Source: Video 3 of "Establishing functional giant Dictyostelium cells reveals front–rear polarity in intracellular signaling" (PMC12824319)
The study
The authors enlarge living Dictyostelium discoideum amoebae by partly blocking cytokinesis, using the myosin II inhibitor blebbistatin plus shaking culture, to make multinucleated cells big enough to map signals inside a single cell.

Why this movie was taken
In normal-sized cells, cAMP spreads too fast to locate. One giant cell expresses the cAMP sensor Flamindo2, which dims when cAMP rises. It was starved for about 7 h in buffer, then imaged by spinning-disk confocal (40x objective) every 5 s; the printed clock runs from 0 to 260 s. Left: the sensor signal in false colour (the matching figure uses inverted intensity). No colour key is shown, so which colour means high cAMP is not certain from the frames. The sensor is not ratiometric here, so cell thickness and shape may also affect the colour. Right: outlines of the same cell, accumulating over time, apparently coloured from blue (early) to red (late). Scale bar 20 µm.

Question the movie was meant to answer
Does the cAMP signal change uniformly across a giant cell, or differ by place and time, and how does any pattern relate to the cell's movement?

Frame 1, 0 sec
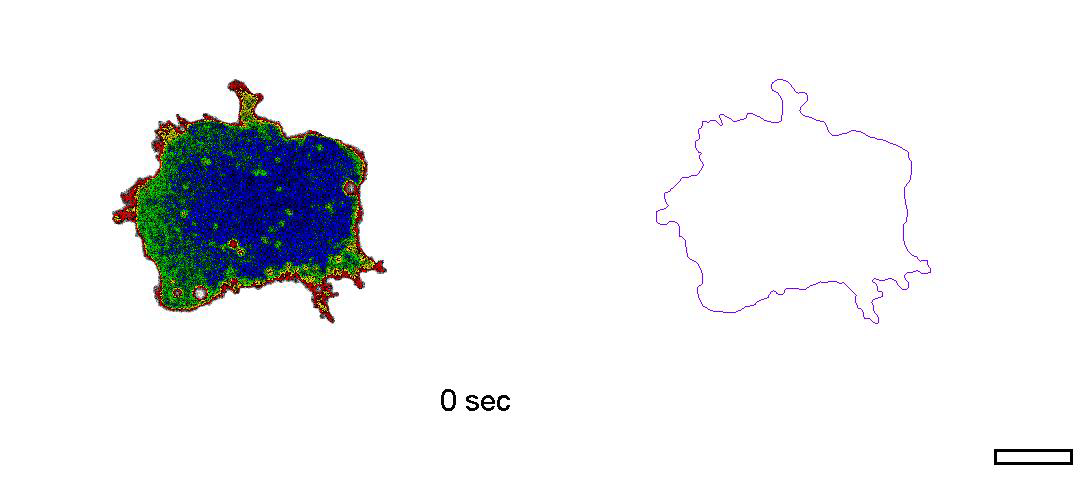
This is a single aggregation-stage Dictyostelium amoeba, roughly 65 µm across where a normal one is about 10 µm, and presumably multinucleate because its divisions were blocked. From other work, starved cells detect extracellular cAMP through the receptor cAR1, which activates adenylyl cyclase. New cAMP acts inside the cell through PKA and is secreted to relay the signal, while phosphodiesterases such as RegA clear it, giving pulses every several minutes. The same receptors steer actin assembly. Because diffusion time grows with distance squared, cAMP should need seconds rather than a fraction of a second to cross this cell, so local differences might survive long enough to film.

The cell has no single front yet: it extends thin, branched protrusions from several sides. Vacuole lumens, which exclude the cytosolic sensor, share the colours of the thin margin, so that end of the scale probably means weak Flamindo2 fluorescence and the broad interior is bright, consistent with low cAMP. The cytoplasm along one flank, with the large vacuoles at its corner, reads dimmer. That could be locally higher cAMP or just a thinner region, and a single frame cannot separate them; dimming that spreads without a matching shape change would favour cAMP.

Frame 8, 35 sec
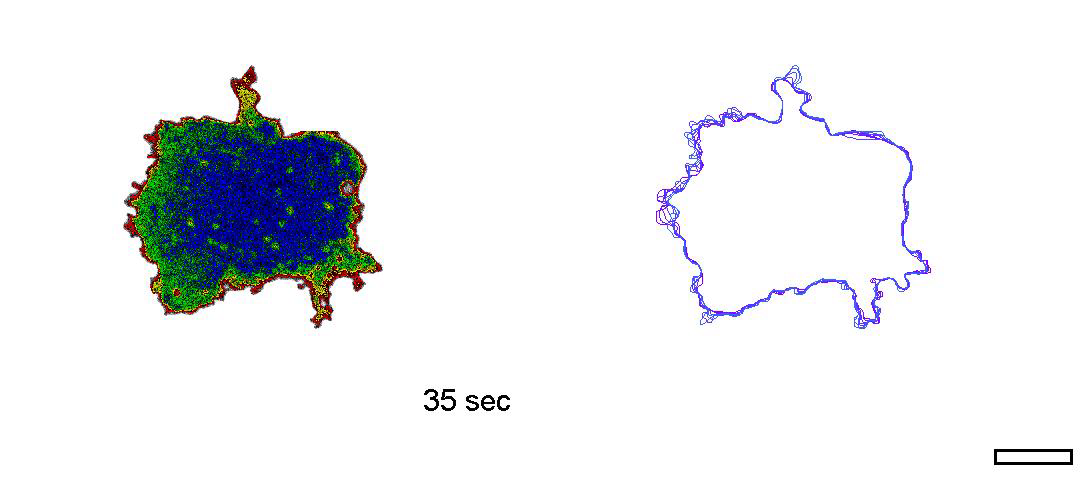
The cell is probing its surroundings without yet moving, and nothing here looks like a cAMP pulse. Actin-driven protrusions remodel locally: the largest one on the dimmer flank shortens by roughly 3 µm while small spikes come and go beside it, and the long protrusion on an adjacent side lengthens by about as much. The opposite edge barely shifts, so the stacked outlines nearly coincide and no side has won the competition to become a front.

The dimmer flank neither spreads nor fades. Unbound cAMP should even out across this cell within about 10 seconds, so a lasting difference would need steady local synthesis balanced by breakdown. A thinner, actively ruffling flank is the simpler reading.

The large vacuole in that flank's corner shrinks by 10 s and is gone by 20 s. It is probably a contractile vacuole expelling water, though it may have left the focal plane. The flank stays dim afterwards, so the vacuole was not the cause.

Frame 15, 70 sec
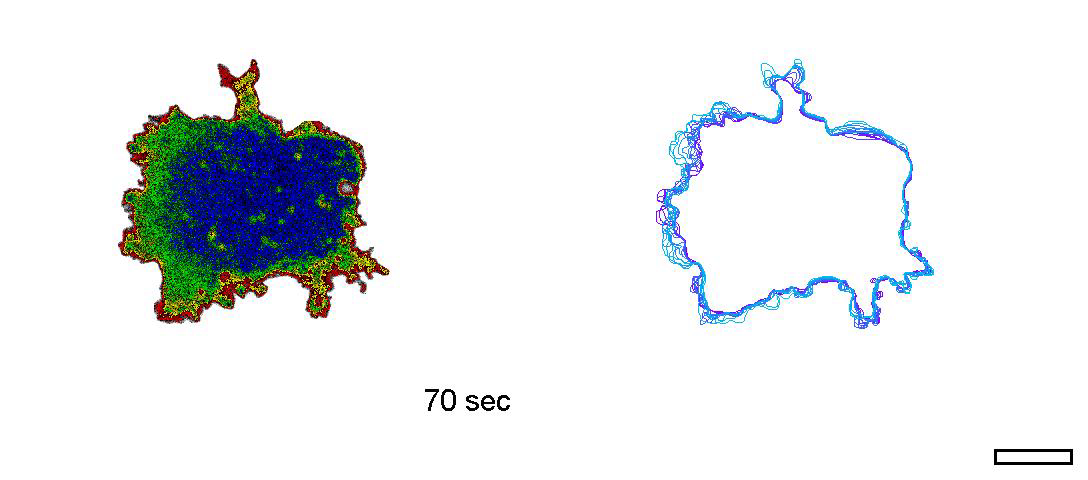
The flank that already read dim is becoming the cell's most active edge. From about 50 s, actin-driven protrusions push its upper and lower parts outward by roughly 3-5 µm, filling in around a middle that barely advances. The opposite edge hardly retracts, so the cell is spreading on one side, not yet crawling. The long protrusion nearby forks at its tip, as Dictyostelium pseudopods commonly do.

Over the same seconds Flamindo2 hardly changes. The interior and the middle of the flank hold their level, and only the corner at the flank's lower end dims, by about a quarter of an intensity step. Protrusion is therefore building up while any cAMP change is still slight. Local cAMP synthesis beginning at that corner could explain its dimming, but so could cytoplasm thinning as the corner changes shape. Dimming that crosses the interior and reaches the nearly immobile far side would be much harder to attribute to shape.

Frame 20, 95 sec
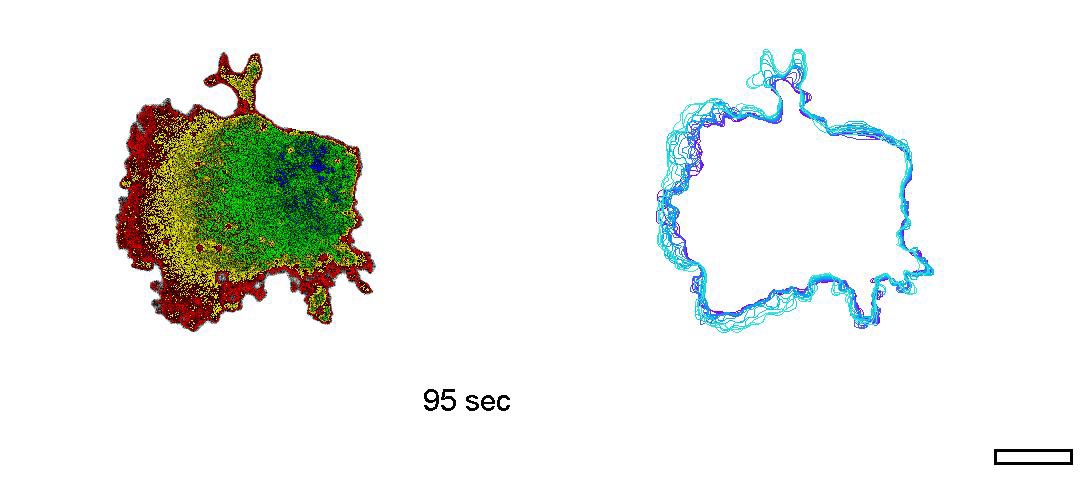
The cell is now raising cAMP, and the rise starts at the active flank and moves across the cytoplasm. Flamindo2 dims at the flank edge from about 75 s, then in successive zones inward. The boundary of the brightest cytoplasm retreats roughly 25 µm, fastest after 85 s, leaving only a patch near the opposite side. That side and the interior hardly change shape, so thinning cannot explain most of this; bleaching would not be directional.

Clear dimming begins on the far side only at about 90 s, some 15 s after the flank and roughly 40 µm away. Free diffusion from the flank alone should be quicker, but published estimates of cAMP mobility in mammalian cytoplasm run from about 5 to 780 µm²/s (PMC4726171), so binding could slow it enough. Sustained synthesis at the flank would then fit. So would an extracellular cAMP wave reaching that side first and activating cAR1 progressively: waves move at about 40-120 µm/min around spiral centres (PMC10027319) and about 200 µm/min in slugs (PMC6478855), which brackets the lag seen here.

The dimmest flank is also where protrusions broaden, advancing a few µm at its corners. They began before the strong dimming, so cAMP probably did not trigger them; one receptor input may drive both. At the far margin a vacuole shrinks from about 75 s and is gone by 90 s, before strong dimming there, probably a contractile vacuole discharging.

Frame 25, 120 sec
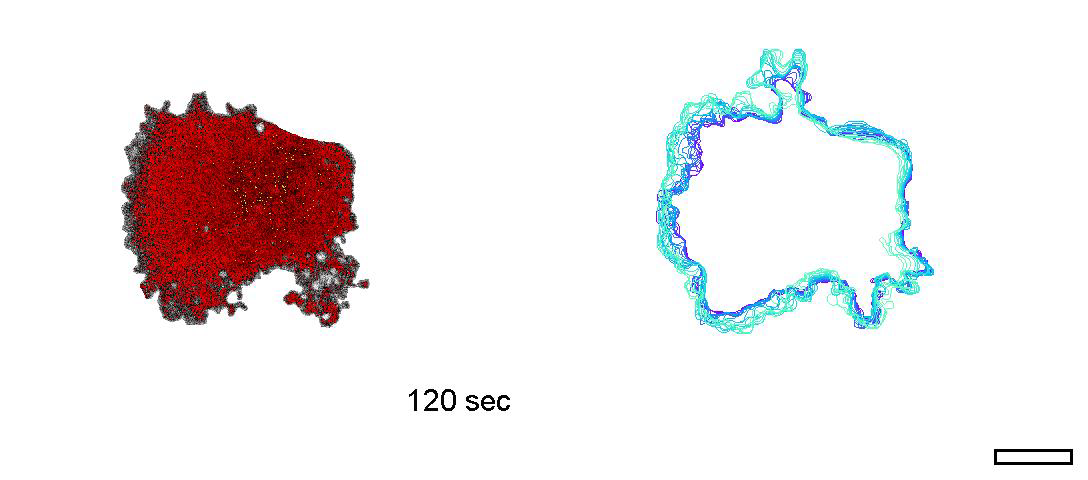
The cAMP rise has now reached the whole cell, so what began on one flank has become a cell-wide pulse. Flamindo2 falls halfway at about 90 s near the flank and at about 101-104 s near the far side, so the rise crosses roughly 40 µm in 10-15 s, about 3-4 µm/s. Each place takes some 20 s to dim, so much of the 35-40 s from first to last dimming is local rise time, not travel. At roughly 160-220 µm/min the crossing matches or exceeds published extracellular wave speeds (PMC10027319, PMC6478855). Wave passage over cAR1 is therefore as plausible as synthesis at the flank plus spread. The rim still reads a dimmer step than the interior, so the display is not at its floor. The sensor could be, since the interior falls to about 30% of its starting level and Flamindo2 can drop only to about 25% (PMC4069001).

At 105 s the forked protrusion is still brighter than the cytoplasm at its base, and dims by 115 s; a rounding protrusion at the far corner shows the same delay. The fork's neck has thinned since about 90 s to a faint bridge, which may slow cAMP entry, although thickness and focus also differ. The fork then vanishes in one 5 s step, more likely lost from the focal plane or segmentation than retracted.

The flank stops advancing and bristles with short spikes, while the vacuolated protrusions at the far corner thin and partly withdraw. High cAMP has therefore not yet driven crawling.

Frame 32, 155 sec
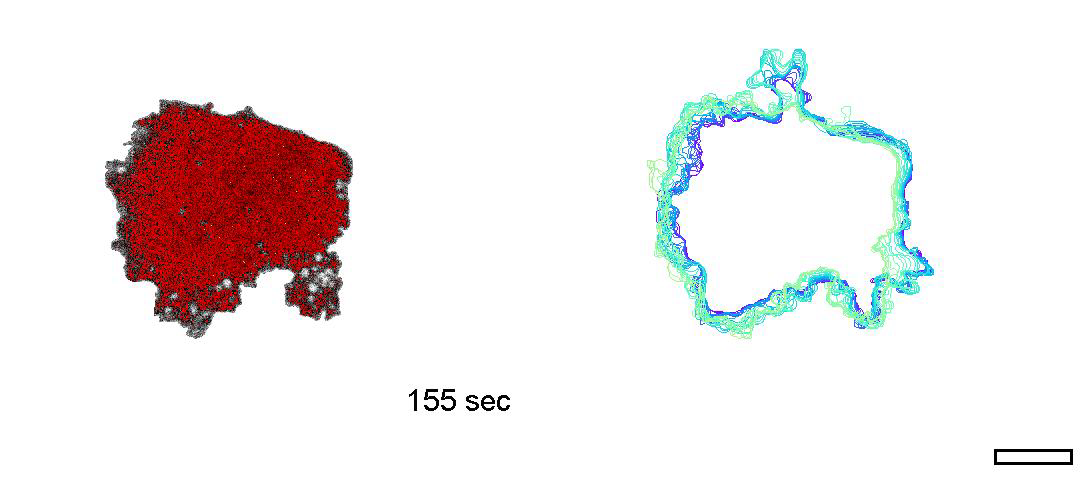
The cell is holding its cAMP pulse at a plateau while it begins to polarise. The last bright Flamindo2 specks are mostly gone by about 130 s, and the interior then stays almost uniformly dim. Synthesis probably now balances secretion and breakdown, although a sensor near saturation would look flat too. A faintly brighter patch toward the far side comes and goes within the noise, so I see no clear recovery.

Motility is no longer uniform. The flank where cAMP rose first pushes out short pseudopods, including one that starts as a spike at 145 s and broadens to extend about 4 µm by 155 s. The vacuole-rich lobe at the opposite corner pulls in by roughly 7 µm and rounds up, and the far edge withdraws 1-2 µm. This is the first hint of a front and a rear, aligned with the direction in which cAMP spread. Because cAMP is now nearly even, its current level alone cannot specify that axis; asymmetric receptor signalling to actin, or a memory of the earlier asymmetry, probably does.

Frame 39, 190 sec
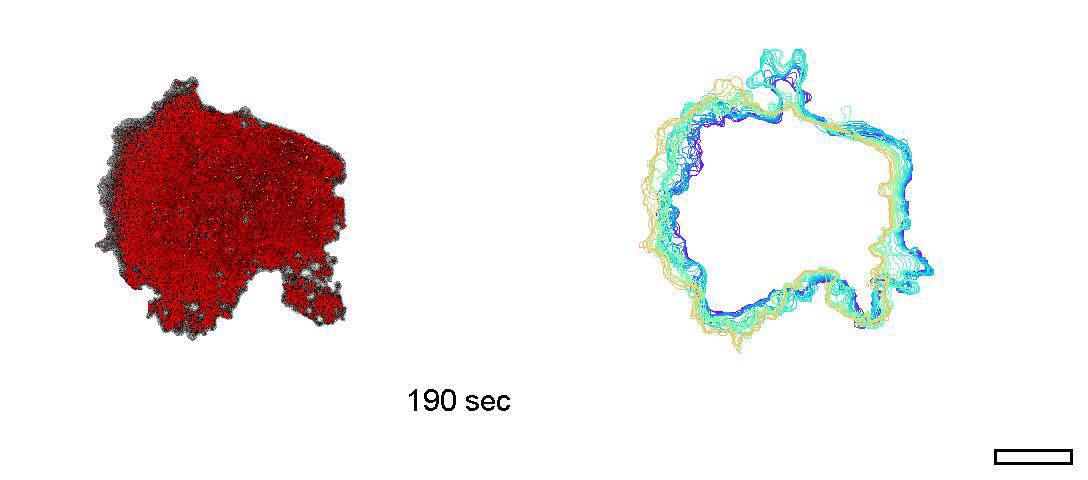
The cell is now starting to crawl, led by the flank where cAMP rose first, as its cAMP plateau probably begins to end. Separate pseudopods on that flank give way to a nearly continuous, sensor-poor rim by 180-190 s, several µm ahead of its 155 s position in places. Actin polymerisation has probably become coordinated along the whole side. At one end of the flank, a bump appearing around 165 s grows into a pointed pseudopod about 6 µm long, while the far edge withdraws another 1-2 µm and the vacuolated lobe trails on a narrow neck.

Flamindo2 brightens slightly: bright specks multiply from about 180 s, mainly in the far half, where cAMP rose last. The patch I dismissed as noise may have been early recovery. Breakdown and secretion may now be overtaking synthesis there while the flank lags. However, that half was brightest at baseline, so even a uniform cAMP fall would show there first, and cytoplasm thickening behind the advancing front could add signal.

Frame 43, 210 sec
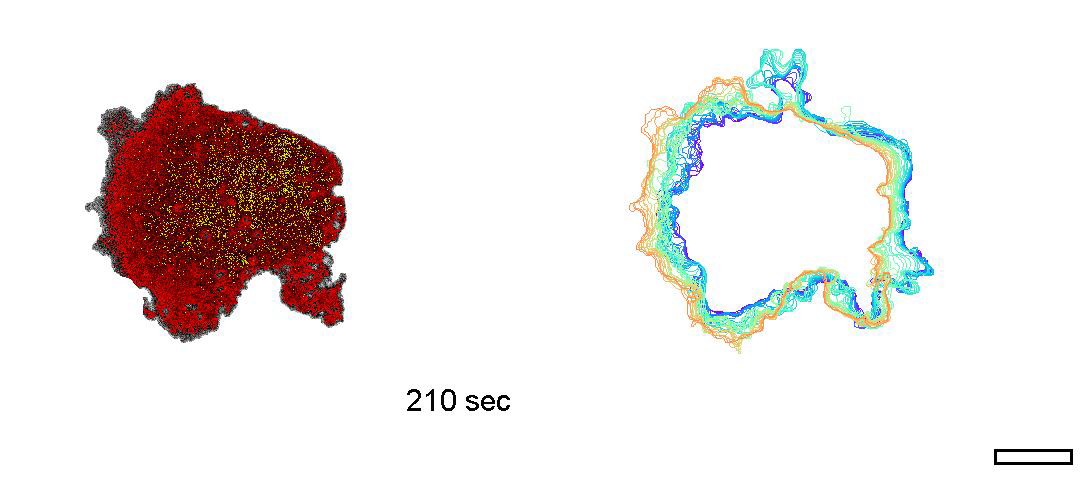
The cell is now clearly ending its cAMP pulse, so the recovery I called tentative at 190 s is real. Flamindo2 brightens in every successive frame, fastest after 205 s, as bright specks thicken across the centre and far half. Because the far edge hardly moves, cytoplasmic thickening is an unlikely main cause, and bleaching would dim the sensor. Adenylyl cyclase has probably adapted while secretion and breakdown remove cAMP. In other work, RegA is held off by ERK2 during the rise and reactivated afterwards (PMC10865387).

Recovery builds over a broad territory rather than sweeping as a sharp front. The bright specks stop roughly 10 µm short of the leading flank, but the cytoplasm there also brightens over the same 20 s, within a lower intensity step. So the flank that rose first is already falling with the rest, from a dimmer starting level. The vacuolated lobe stays dim, although the vacuoles that filled it earlier take up much less of it now.

The front keeps working as cAMP falls: a sensor-poor pseudopod swells about 3-4 µm outward near the flank's upper end, and the neighbouring pointed pseudopod broadens and fills with cytoplasm. Protrusion therefore does not need the global cAMP peak, and the rear has yet to follow.

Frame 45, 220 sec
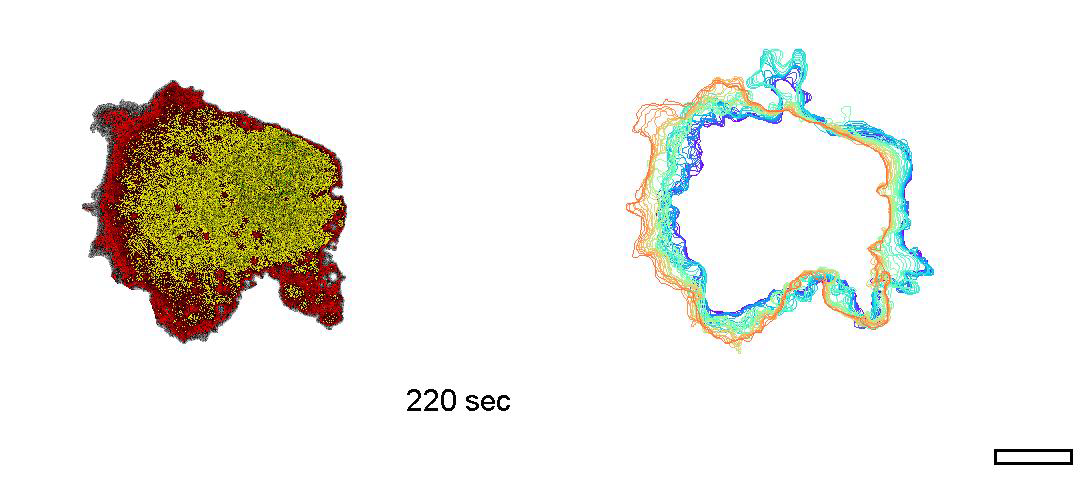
The cell is now clearing cAMP almost everywhere at once, and the decline is speeding up. Flamindo2 goes from scattered bright specks to nearly continuous brightness within 10 s. The far half also passes a higher intensity step by 220 s, so it stays slightly ahead in recovery. The change occurs with little movement of the cell outline, supporting real cAMP loss, probably as reduced synthesis lets RegA and secretion dominate. It spreads across the cell much faster than the rise did, suggesting distributed breakdown rather than a travelling wave.

The bright territory now reaches within about 6 µm of the leading flank, as the cytoplasm there keeps recovering, and the remaining dim rim could be mostly thin pseudopodial cytoplasm. The vacuolated lobe, dim until now, brightens in patches.

The upper flank pseudopod extends about 2 µm, widens and fills with cytoplasm, while the far edge barely withdraws. Protrusion thus continues through the fall.

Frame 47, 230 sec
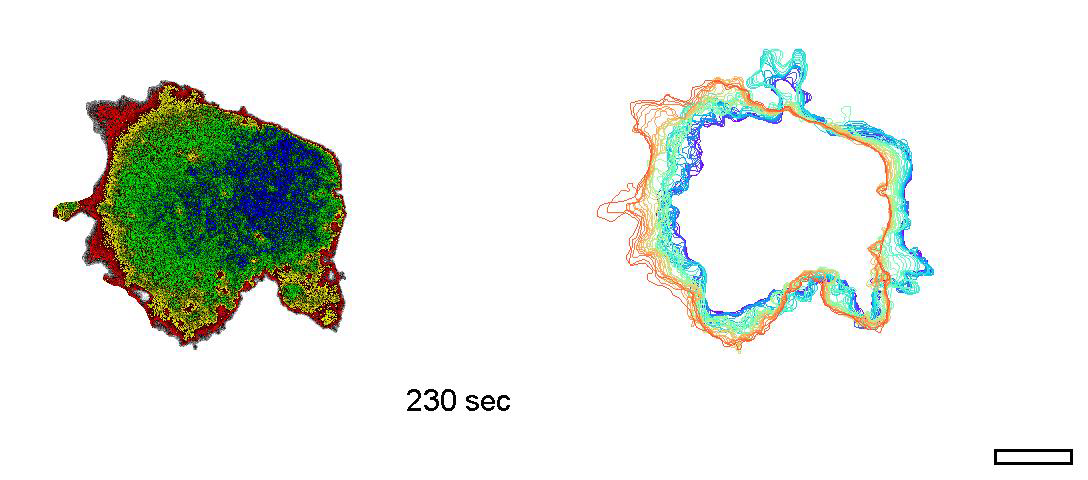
The cell is in the steepest part of its cAMP fall, and the flank where cAMP first rose is now falling with the rest. Flamindo2 climbs about two intensity steps through the interior in 10 s, with the far half leading and the flank-side cytoplasm following about 5 s behind. This lag could be a gradient in clearance, or an even fall over cytoplasm that was already brighter at the far side. The vacuolated lobe also brightens while its outline hardly moves, again pointing to breakdown and secretion outpacing synthesis throughout.

At mid-flank, a small spike becomes a protrusion reaching about 8 µm farther out, with a bright knob on a dim neck. That sensor-rich knob argues against persistently high cAMP at the whole front; the remaining narrow rim is probably thin. Such fast growth could be a pressure-driven, bleb-like extension, though a protrusion entering focus could mimic it. The far edge stays put, so the cell is still spreading forward more than hauling its rear.

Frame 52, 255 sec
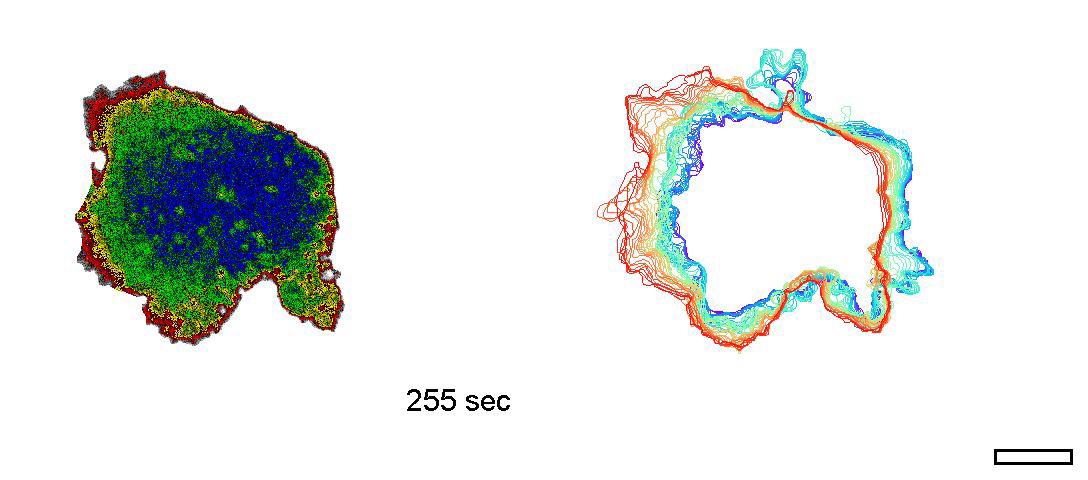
The cell has nearly finished its cAMP pulse, and the fall is levelling off. Flamindo2's brightest zone spreads toward the original flank until about 240-245 s, then stays nearly constant to 255 s, slightly below its starting brightness. Breakdown and secretion have probably brought cAMP close to baseline. The small shortfall could be residual cAMP, bleaching or a cell spread over about a third more area.

The restored pattern again has a bright interior and a dim flank. The ramp has moved outward with the edge and again spans its outer 15-20 µm, which fits cytoplasm tapering toward the front. A taper alone has a problem, however: at the cAMP plateau the ramp shrank to the outermost 6 µm or so, whereas thin cytoplasm should have stayed proportionally dimmer farther in. Unless background light hid this, some of the resting ramp could be mildly higher cAMP near the flank. Small dim islands persist within the recovered interior, probably organelles that exclude the sensor.

The mid-flank knob shortens by 235 s and is replaced by short lobes by 240 s, so it was a transient probe rather than a new front. The flank's upper end keeps widening its pseudopod edge by a few µm, while the far edge withdraws only about 2 µm. The polarity formed during the pulse therefore outlasts it, but rear retraction still lags behind protrusion.

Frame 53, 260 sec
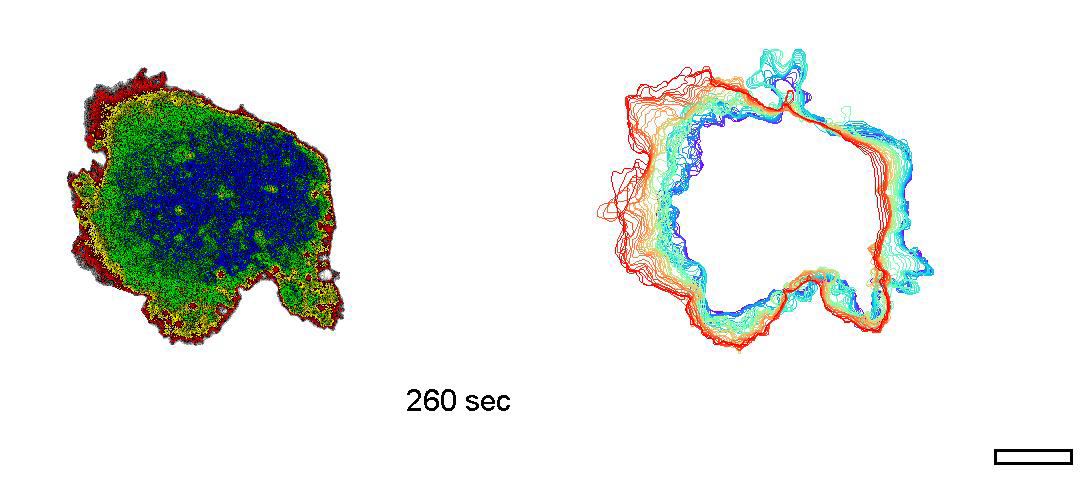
The cell is back near its low-cAMP state but keeps advancing the flank where cAMP first rose. Flamindo2's brightest zone changes little, consistent with breakdown and secretion again matching synthesis. At mid-flank, a lobe pushes out by up to about 6 µm in one 5 s step and is already filled with sensor-rich cytoplasm. Actin-driven protrusion, perhaps helped by internal pressure, could produce this. Its brightness argues against high cAMP there.

Over the whole movie, the upper and middle parts of this flank advance by roughly 12-18 µm while the far edge withdraws only about 7-8 µm. The cell's footprint grows from about 2,500 to 3,400 µm², so much of the movement is spreading rather than whole-cell translocation. Residual blebbistatin could weaken rear contraction, but that is a guess.

The cAMP rise was therefore local and directional, whereas its fall was nearly cell-wide. Its starting side matches the direction of movement, but one pulse cannot show that cAMP set it, especially since protrusions there came first.

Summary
A starved Dictyostelium cell relays cAMP. In other work, cAR1 activates adenylyl cyclase, while RegA and secretion lower internal cAMP. This giant cell, about 65 µm across, fired one full pulse, taking dim Flamindo2 to mean high cAMP. Until about 50 s it only probed with local protrusions. One flank then spread, and from about 75 s Flamindo2 dimmed there and progressively inward. The half-way point crossed roughly 40 µm in 10-15 s (about 3-4 µm/s), each place took about 20 s to dim, and the far side was included by 115-120 s. cAMP stayed high, or the sensor was near its floor, until about 180 s. Flamindo2 then recovered almost together across the cell, fastest between 210 and 235 s, and levelled off near baseline by 245-260 s. Synthesis probably adapted while removal continued. The flank that rose first became the front from about 155 s. By 260 s it had advanced roughly 12-18 µm while the opposite edge withdrew about 7-8 µm, and the footprint had grown by about a third. Protrusion continued through the plateau and the fall.

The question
The movie answers this partly. It shows clearly that the rise is not uniform: at 95 s the flank is dim while the far side is still bright, with little shape change in between. The fall is more even: the far half reaches half recovery only about 3-4 s before the flank side. The resting gradient at 0 and 260 s follows the edge as tapering cytoplasm would, but it nearly vanishes at the plateau, so its cause is undecided. Movement aligns with the side where cAMP rose first (outlines at 190 and 260 s). Cause is unresolved: protrusions there preceded strong dimming, extracellular cAMP was not measured, and this is one pulse in one cell.

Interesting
1. The rise took 10-15 s to cross the cell but recovery differed by only 3-4 s. The crossing speed, about 160-220 µm/min, is close to that of extracellular cAMP waves (about 200 µm/min in slugs, PMC6478855; 40-120 µm/min at spiral centres, PMC10027319), so a passing wave or a local source plus spread could produce it. A near-even fall is not a rule: in another giant cell of the study (Supplementary Video 4) recovery also swept across, over about 25 s. Confidence: fairly high for the asymmetry in this cell, low for mechanism. Test: uncage cAMP at one edge, compare wild-type, adenylyl cyclase-null and regA-null giants, and use a ratiometric sensor.

2. The flank spread from about 50 s, before strong dimming, and kept advancing as cAMP fell. Receptor signalling to actin may set polarity separately from internal cAMP. Confidence: moderate for the order, although slight early dimming may be missed. Test: co-image a Ras or PIP3 reporter and F-actin with Flamindo2, with adenylyl cyclase removed.

3. The forked protrusion was still brighter than its base at 105 s and dimmed by 115 s, while its neck thinned; a protrusion at the far corner was delayed too. A narrow neck may delay cAMP entry, making protrusions brief compartments. Confidence: low, because thickness and focus also matter. Test: fast volumetric imaging with a reference fluorophore, plus photoactivated tracers across necks.

